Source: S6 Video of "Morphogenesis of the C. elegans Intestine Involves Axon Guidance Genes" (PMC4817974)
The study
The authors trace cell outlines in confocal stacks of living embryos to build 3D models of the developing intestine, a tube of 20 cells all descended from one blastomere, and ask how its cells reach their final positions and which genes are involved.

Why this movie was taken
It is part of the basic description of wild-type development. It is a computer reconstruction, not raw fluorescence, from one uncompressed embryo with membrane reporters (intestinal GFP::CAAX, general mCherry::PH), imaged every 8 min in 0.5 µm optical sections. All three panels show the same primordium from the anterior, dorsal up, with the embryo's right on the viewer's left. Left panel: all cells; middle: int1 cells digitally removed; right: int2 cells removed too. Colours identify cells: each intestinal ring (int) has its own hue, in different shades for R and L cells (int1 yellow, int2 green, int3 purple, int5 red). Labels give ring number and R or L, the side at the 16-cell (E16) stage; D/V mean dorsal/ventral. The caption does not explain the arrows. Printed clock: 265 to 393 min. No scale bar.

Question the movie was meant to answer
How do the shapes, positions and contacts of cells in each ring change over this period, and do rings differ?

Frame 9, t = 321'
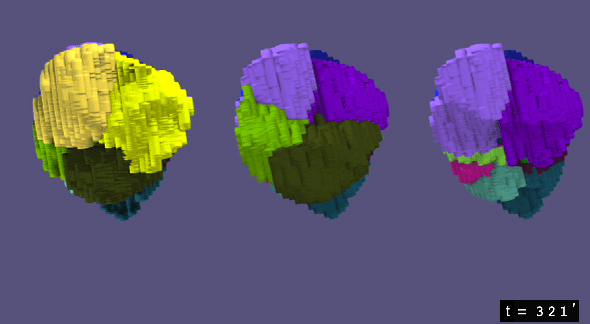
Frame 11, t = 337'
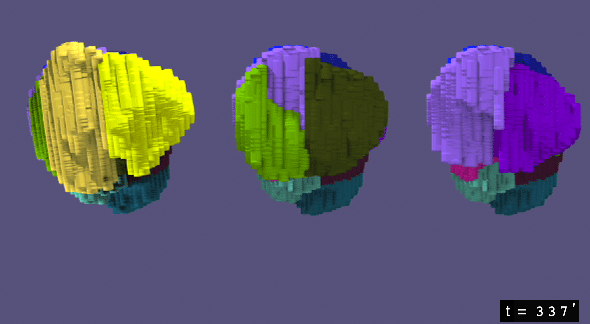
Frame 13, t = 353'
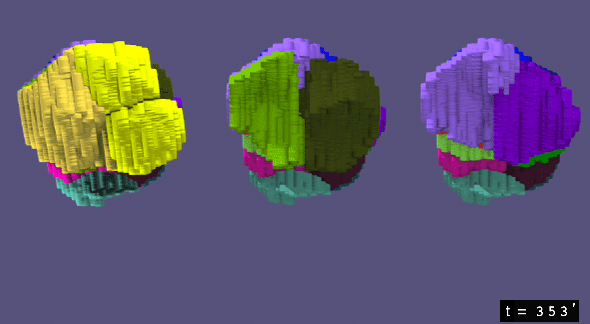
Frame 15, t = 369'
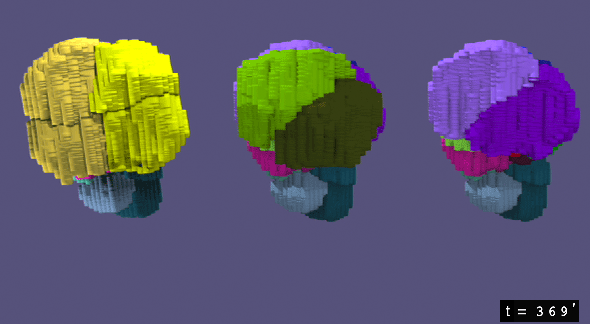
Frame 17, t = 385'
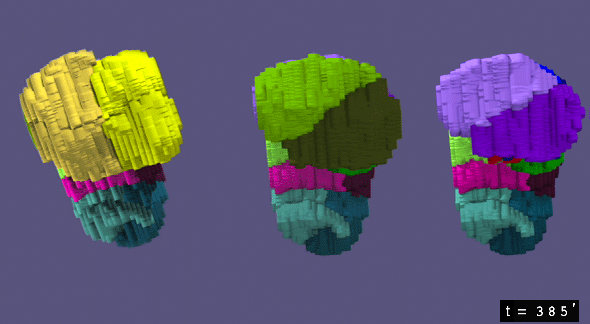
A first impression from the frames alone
Int2 and int3 lean in opposite directions just before int2 catches up and the two rings lock at the same angle. Seen: at 345 min the int3 contact leans clockwise (seen from the anterior) by nearly 30°, while the int2 contact in front of it leans the other way. At 353 min int2 is near vertical and int3 still leans about 20°. Int2 then turns faster than int3, and by 369–377 min the contacts are nearly parallel at about 50–60°. Inference: the rings slip freely while int2 is inserting and become coupled only once its interface with int3 is complete. A turn starting in or behind int3 and passing forward would explain both the lag and the catch-up. Established: a clockwise int2 movement is described, but the background does not mention an opposed phase followed by locking. Model tilt cannot easily produce opposite leans in two rings of the same frame.

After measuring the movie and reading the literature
Neighbouring gut rings briefly tilt opposite ways, already plotted
In one reconstructed worm embryo the second gut ring briefly tilts against the third before turning rapidly to a similar angle; the authors already plotted this, and their other evidence does not support the two rings locking together.

The tests that would decide cause, namely several embryos measured face-on at short intervals and loss of contact between the rings, cannot be run on this material. What follows is one embryo.

The worm gut is a row of cell rings, most with one right and one left cell. Rings 2 to 4 turn clockwise, seen from the front. The first reader saw ring 2 lean against ring 3 just before turning, then match it, and proposed slipping followed by locking.

The observation is real in 1 of 1 embryo, at one time point. The right-left contact measures -15 degrees in int2 and +29 in int3 at 345 min, -5 and 20 at 353, 23 and 33 at 361, 52 and 53 at 369, and 64 and 60 at 377. Rolling the model cannot tilt two rings oppositely. The reversed lean is mainly in the lower half of a curved contact, so it looks like cell shape at ring closure (inference). The published contact areas agree on where the rings are offset.

The paper already plots it: Fig 2D shows the same dip and crossing in this embryo, and the caption says int2 closes at 345 min by mode 1, then rotates, with int3 starting at 329. Mode 1 occurs in 7 of 26 embryos. The sequence does not generalise even there: in 3 of 3 other mode 1 embryos shown, the int3 junction is still near the dorsal midline when int2 closes (by eye, dorsal plane only). Other embryos do show int3 first.

Locking is not supported. The authors report no obvious coupling between rings. int2 trails int3 again at 385 min and at hatching, and int4 reaches the same angle. Diagonal contacts between int2 and int3 persist after the angles meet. A turn passing forward fits int4 leading in this embryo, but order varies: 3L first in one embryo, 2L labelled before 3L in S4 Video, and 4L turning early after germ-cell-precursor ablation while 2L and 3L lag. Similar end angles may reflect shared surroundings, since right cells of all three rings stop before or at the same boundary; that is correlation.

The ordinary account is preferred for this embryo: int3 was already a complete ring and had started, int2 had to close first, then turned fast. Against my reading, int2's angle falls from 321 to 345 min by more than closure obviously explains, so a brief real backward shift remains possible. Contact-driven acceleration is not excluded either. Nearest papers opened are the source itself and the 2013 reconstruction of int2 wrapping clockwise; the observation adds nothing new to them.

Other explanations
(1) Slip, then coupling on completion of the interface (first reader), about 8%. For: angles converge 16-24 min after closure, with int2 the faster ring. Against: text reports no obvious longitudinal coupling; Fig 2D by eye has int2 about 53 and int3 about 62 at 385', and about 61 and 73 at hatching; int4, which lies behind int3 in S1 Video, reaches the same angle. Diagonal int3-int2 contacts persist and fluctuate after convergence, LaR about 4-7 square microns from 377' to 417' (S2E, by eye), not what exact alignment predicts.
(2) Turn starts behind int3 and passes forward, about 5%. For: int4 leads int3 and int2 at 345-361' in Fig 2D. Against: 3L, then 2L and 4L in another embryo (Fig 7A); after P4 ablation 4L turns early, before 2R in 2/6 and before 3R in 4/6, and in Fig 9A 4L has crossed the midline while 2L and 3L have not; 2L labelled before 3L in S4.
(3) Tracing/voxel error makes the sign at 345', about 7%. For: one embryo, one time point, stepped surface. Against: jackknife excludes zero; same dip in the authors' plot, though that is not independent data.
(4) A real brief counter-clockwise ventral shift of int2, about 5%. For: int2 angle falls from 321' to 345'. Against: the text reports counter-clockwise movement for int1 and int5 but not int2.

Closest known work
PMC4817974 (source, opened): same embryo, same angles in Fig 2D, and a general statement against coupling between rings. Left as new: nothing in the observation; only the untested idea of contact-dependent catch-up. PMC3764189 (opened, passages): int2 cells wrap clockwise about the lumen axis behind int1, and the int2 boundary shifts clockwise; no int2-int3 angle comparison in the passages read. PMC5997448 (opened, passages): Drosophila hindgut cells slide relative to posterior neighbours as the tube twists, without junctional remodelling; different organ, no lag then matching. PMC13072950 (opened, passages): worm morphogenesis review; no int ring rotation in the passages read.

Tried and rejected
First segmentation merged shades and let background into int3. Second gave int2 48 at 393' because neighbouring pixels intruded; the brightness threshold gave 60. The int1 contact could not be segmented as a reference; the flat int1 trace in Fig 2D was used. S4 Video could not give transverse angles. Narrowed on recheck: my earlier idea that int3 generally starts first in mode 1 is contradicted by S1A-C. S3D images are single embryos at single times and their closure mode is not stated, so they are not used as mode 2 evidence; at 321' one shows int2 near vertical. Four literature searches gave no closer case.

